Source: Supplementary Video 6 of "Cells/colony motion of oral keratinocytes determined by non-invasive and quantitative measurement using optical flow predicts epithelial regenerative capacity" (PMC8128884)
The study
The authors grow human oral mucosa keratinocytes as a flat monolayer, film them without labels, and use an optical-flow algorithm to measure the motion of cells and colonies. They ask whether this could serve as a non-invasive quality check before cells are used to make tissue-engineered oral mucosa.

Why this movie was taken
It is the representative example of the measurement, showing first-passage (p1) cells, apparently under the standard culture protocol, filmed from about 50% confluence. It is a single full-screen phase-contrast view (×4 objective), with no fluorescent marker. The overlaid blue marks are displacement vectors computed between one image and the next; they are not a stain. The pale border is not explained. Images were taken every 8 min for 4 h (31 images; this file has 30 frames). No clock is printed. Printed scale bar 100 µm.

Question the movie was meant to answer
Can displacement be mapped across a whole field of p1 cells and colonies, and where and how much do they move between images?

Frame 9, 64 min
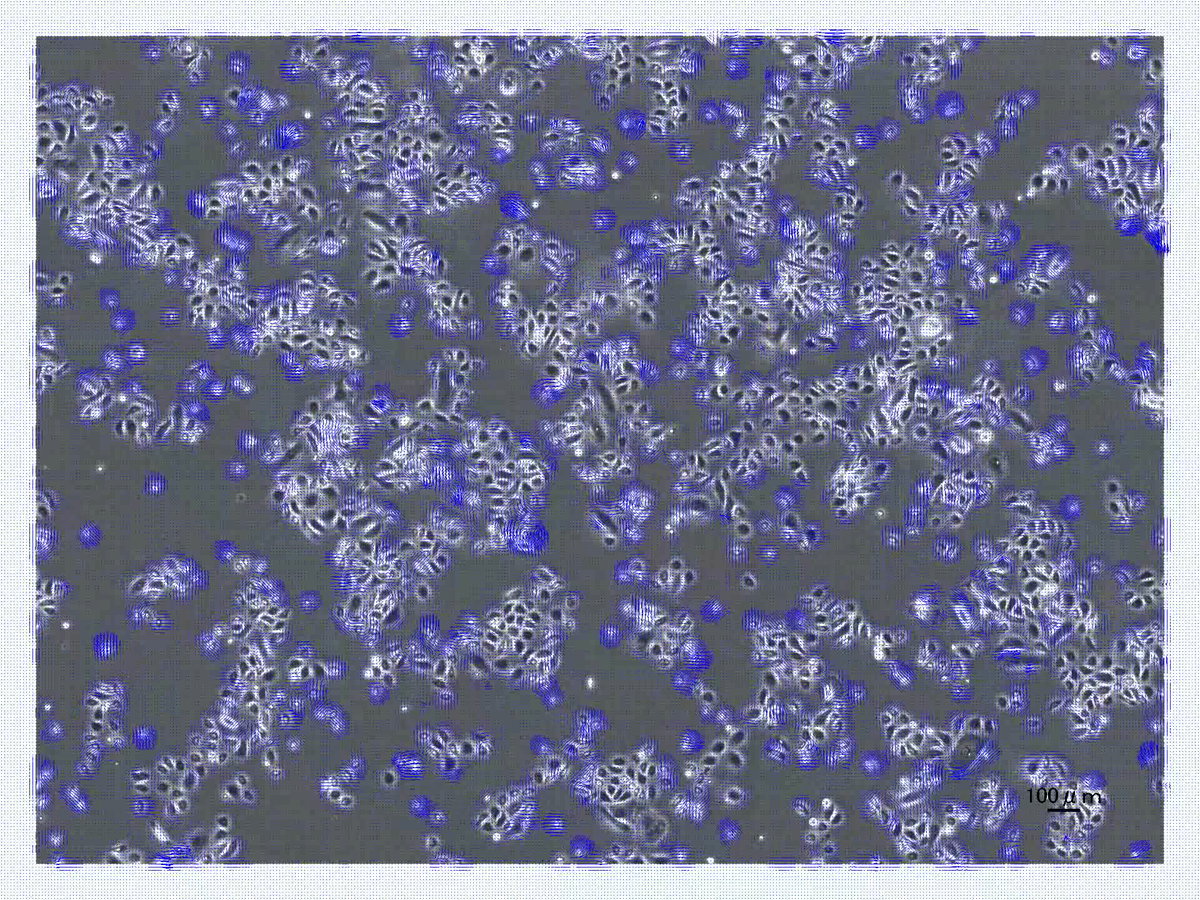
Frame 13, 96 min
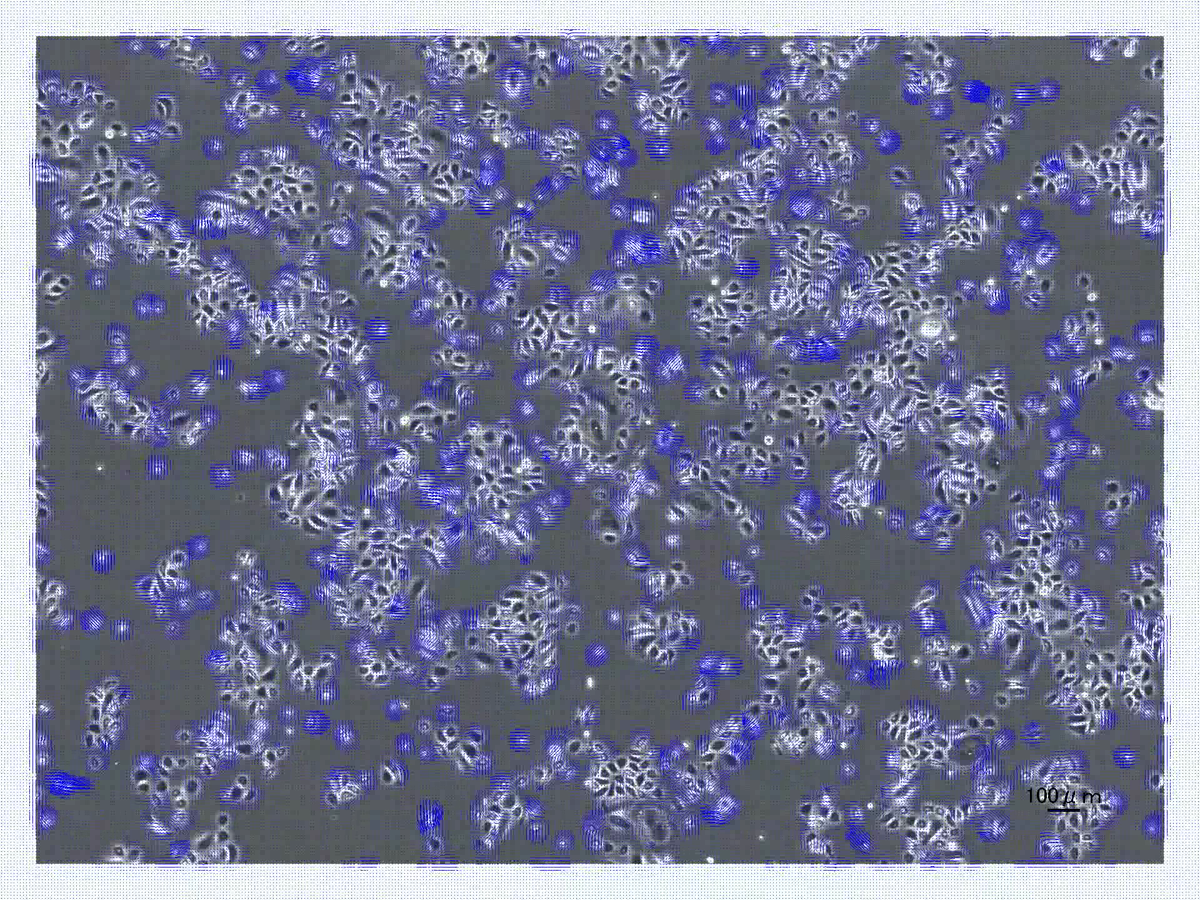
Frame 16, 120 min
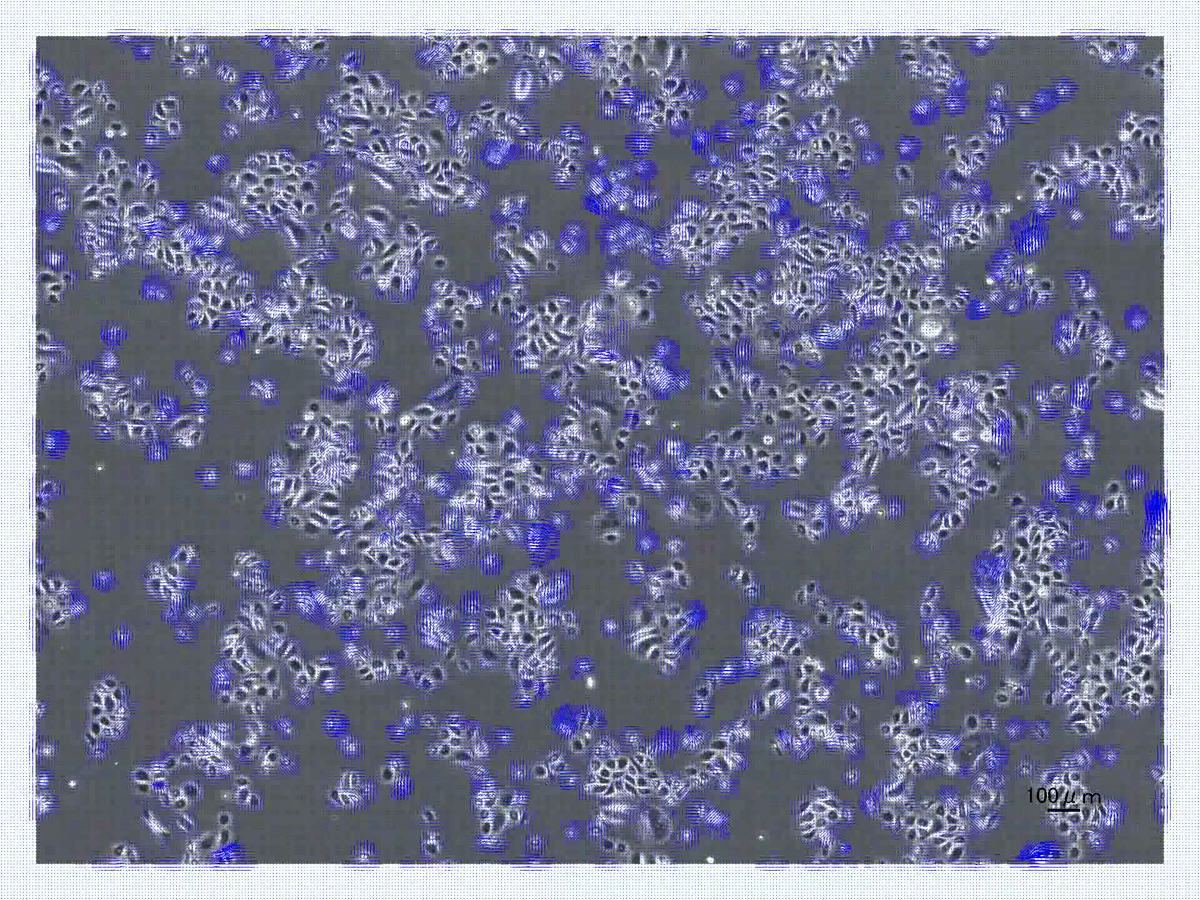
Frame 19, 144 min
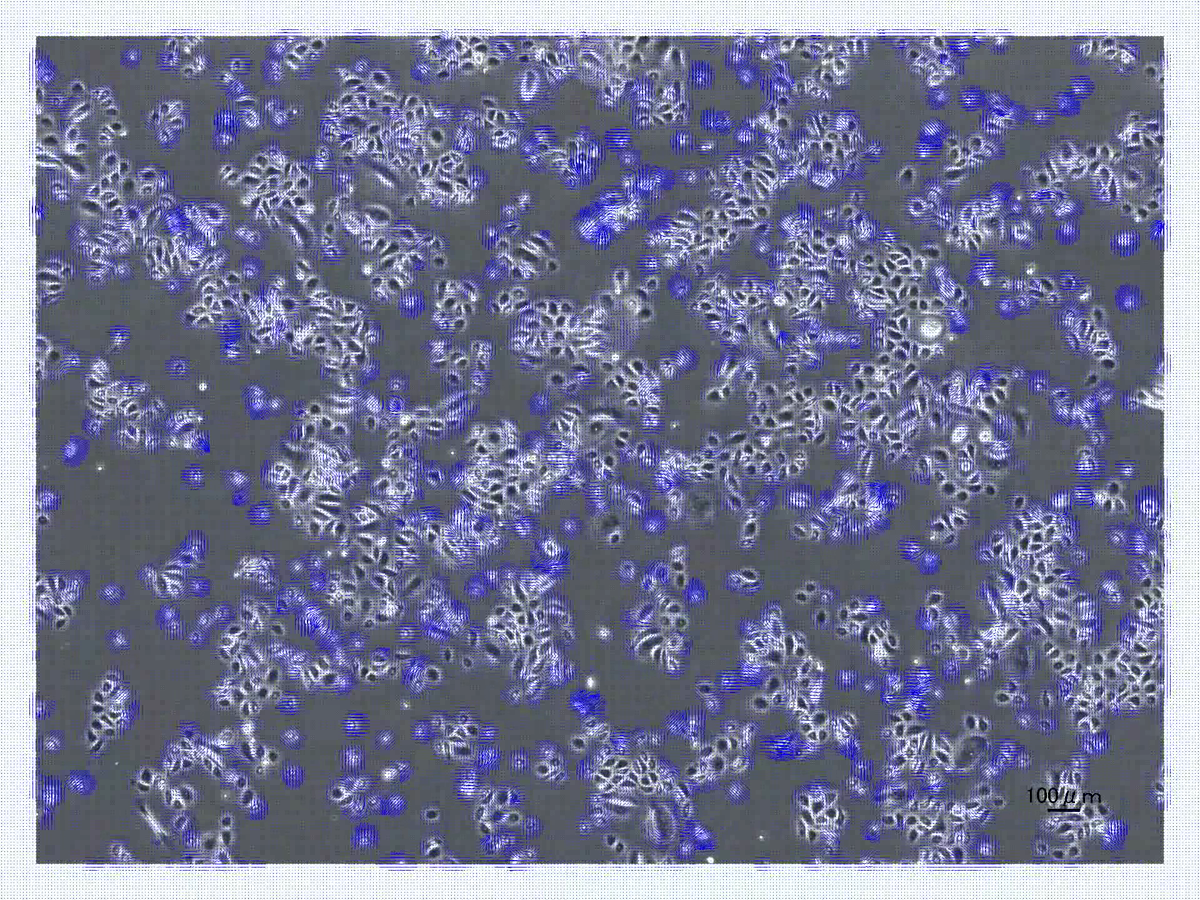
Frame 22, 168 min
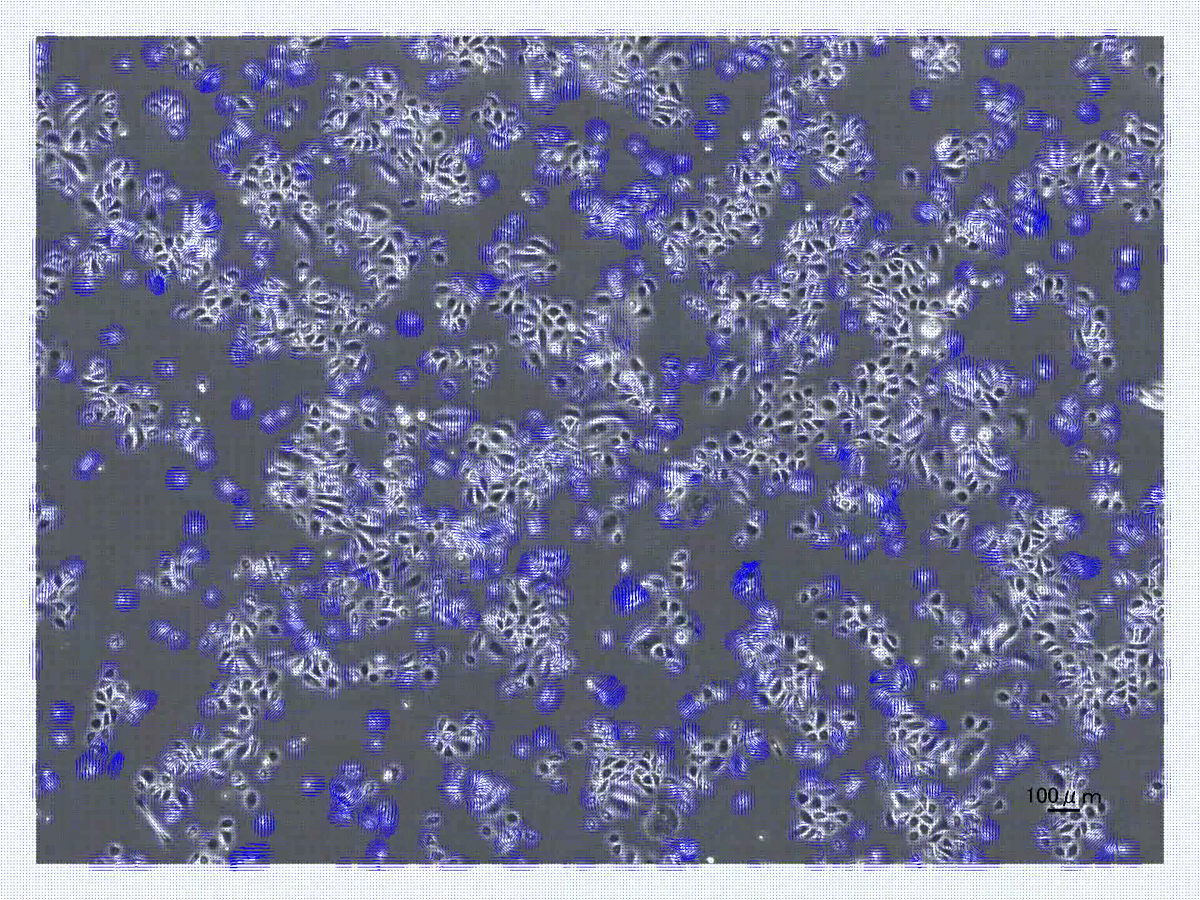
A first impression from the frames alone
Large flat cells seem to fall into two motility classes: nearly immobile or faster than the small cells. Seen: one large dark-bodied solitary cell keeps almost the same place from about 80 to 232 min with few vectors, while neighbours pass or leave it. In contrast, the earlier notes followed fan-fronted large cells at about 4-5 µm/min, above the typical 1-3 µm/min. Established: large flat keratinocytes are often read as more differentiated or less proliferative. Inference: size alone would not predict motion here, and fast large cells could raise a displacement score without indicating proliferative quality, the use proposed for the method.

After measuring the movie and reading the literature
A few large cells switch from still to crawling
In one field of human mouth-lining cells, 28 tracked large cells showed one broad range of speeds rather than a still kind and a fast kind, and 4 of the 28 changed between nearly still and as fast as small cells within four hours, while half never moved fast.

What could not be tested comes first. There is one vector-free field, so switching is not replicated, and there is no stain, so differentiation, division and cause stay open.

The first reader saw one large flat cell stay put while other large, fan-fronted cells outran the small ones, and proposed two motility classes. Supplementary Video 5 shows the same field without vectors, so I tracked 28 hand-picked large cells in clean phase contrast.

The named cell is still for part of the film: 0.08 um/min in frames 15-22, near the debris floor. Earlier it was a spindle or crescent moving about 1 um/min, and it stopped as it flattened. Fast fans are real but few: 5 of 28 large cells ever exceed 1.86 um/min, the small-cell median, over 48 min; 14 never exceed 1.0.

Two classes are not supported. Mean speeds run from 0.16 to 2.09 um/min and one group fits better than two, with limited power. Isolated objects get slower as they get larger, so the ordinary view that large cells move less holds on average. The worry that fast large cells inflate the motion score is weak in this field.

Some fast and still cells are the same cells. Four of 28 had both a 48-min window under 0.5 and one over 1.86 um/min. Three of them (BB, Y, KK) are seen to go from flat to a retracted, ruffle-fronted crawler; BB retracts between two frames. The fourth, II, is a fan that slows at a colony. Within cells, bright thick appearance goes with speed in 26 of 28, beyond what time-shifted data give.

Against a general claim: 24 of 28 did not cross these thresholds, 3 never exceeded 0.5, one bright rounded cell stayed still, and Y shows no overall brightness-speed link. A fixed still subset alongside a few switchers remains possible. The count depends on thresholds set after tracking (9 of 28 at 1.2).

Optical flow itself follows tracked speed in large and small cells alike. A still large cell is also seen in the 7dNoF movie.

The paper's Figs 1-5 and supplementary text give field and donor averages only. Fish keratocytes are known to change between slow spread and fast fan regimes (PMC3086868); what is left is a small human oral example. Longer filming of several fields, then staining the same cells for p63, involucrin and Ki67, would show whether switchers differ from cells that never move.

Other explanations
1. Two fixed classes. For: 3 of 28 always under 0.5, 5 of 28 ever above 1.86. Against: 4 of those 5 fast cells also have slow windows; one-component fit preferred. As stated by the reader, about 10%.
2. Mixture: a fixed still subset (differentiated or senescent) plus a few switchers. Fits 14 of 28 never above 1.0. Not excluded; about 30%. Needs stains and longer films.
3. Optical flow blind to flat cells. Against: independent tracking also gives low speed; vector strength follows tracked speed in large (rho 0.86) and small cells (0.84). About 5%.
4. Mitotic rounding. Against: BB, Y and KK crawl with a ruffled front and no division seen in frames viewed. About 5%.
5. Tracker swaps. Tracks U, W, N, FF, CC, DD drifted and were dropped (Z and R were also left out: cluster, edge). BB and Y checked in consecutive frames; KK in a check. II and O checked only every second frame.

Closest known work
Nearest opened: PMC3086868 (passages). Fish keratocytes are fan-shaped and fast, or round/large and slow, depending on adhesion, and single cells change regime when crossing adhesion boundaries; it cites spontaneous motility initiation. Left as new here: 3 human oral keratinocytes seen going from flat to fan with no imposed change. Differs in species, speed and imposed adhesion.
PMC5206284 (abstract only): model of bistable still and moving lamellipodial fragments.
PMC10449835 (abstract only): fish keratocytes switch reversibly between fast and slow modes.
PMC6904747 (passages opened): colony-average speed marks epidermal stem-cell cultures; no single-cell states in passages read.
PMC4324939 (passages opened): polarisation model for wound-edge keratinocytes.
PMC10935907 (passages opened): expanding v differentiating colonies; nothing on size v speed in passages read.

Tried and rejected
Overall size-speed rho 0.06 over all isolated objects is misleading, since objects under 1100 um2 are mostly still debris; size bins used. Hottest vector patches in challenge movies as a test of fast large cells: many were small cells or one-frame bursts over empty ground. Drift, repeated frames and optical-flow contrast bias rejected as causes. My first wording, that large cells in general switch, was narrowed after counting: only 4 of 28 do so by the stated thresholds. Thresholds were chosen after seeing the tracks; at over 1.2 instead of 1.86 the count is 9 of 28.

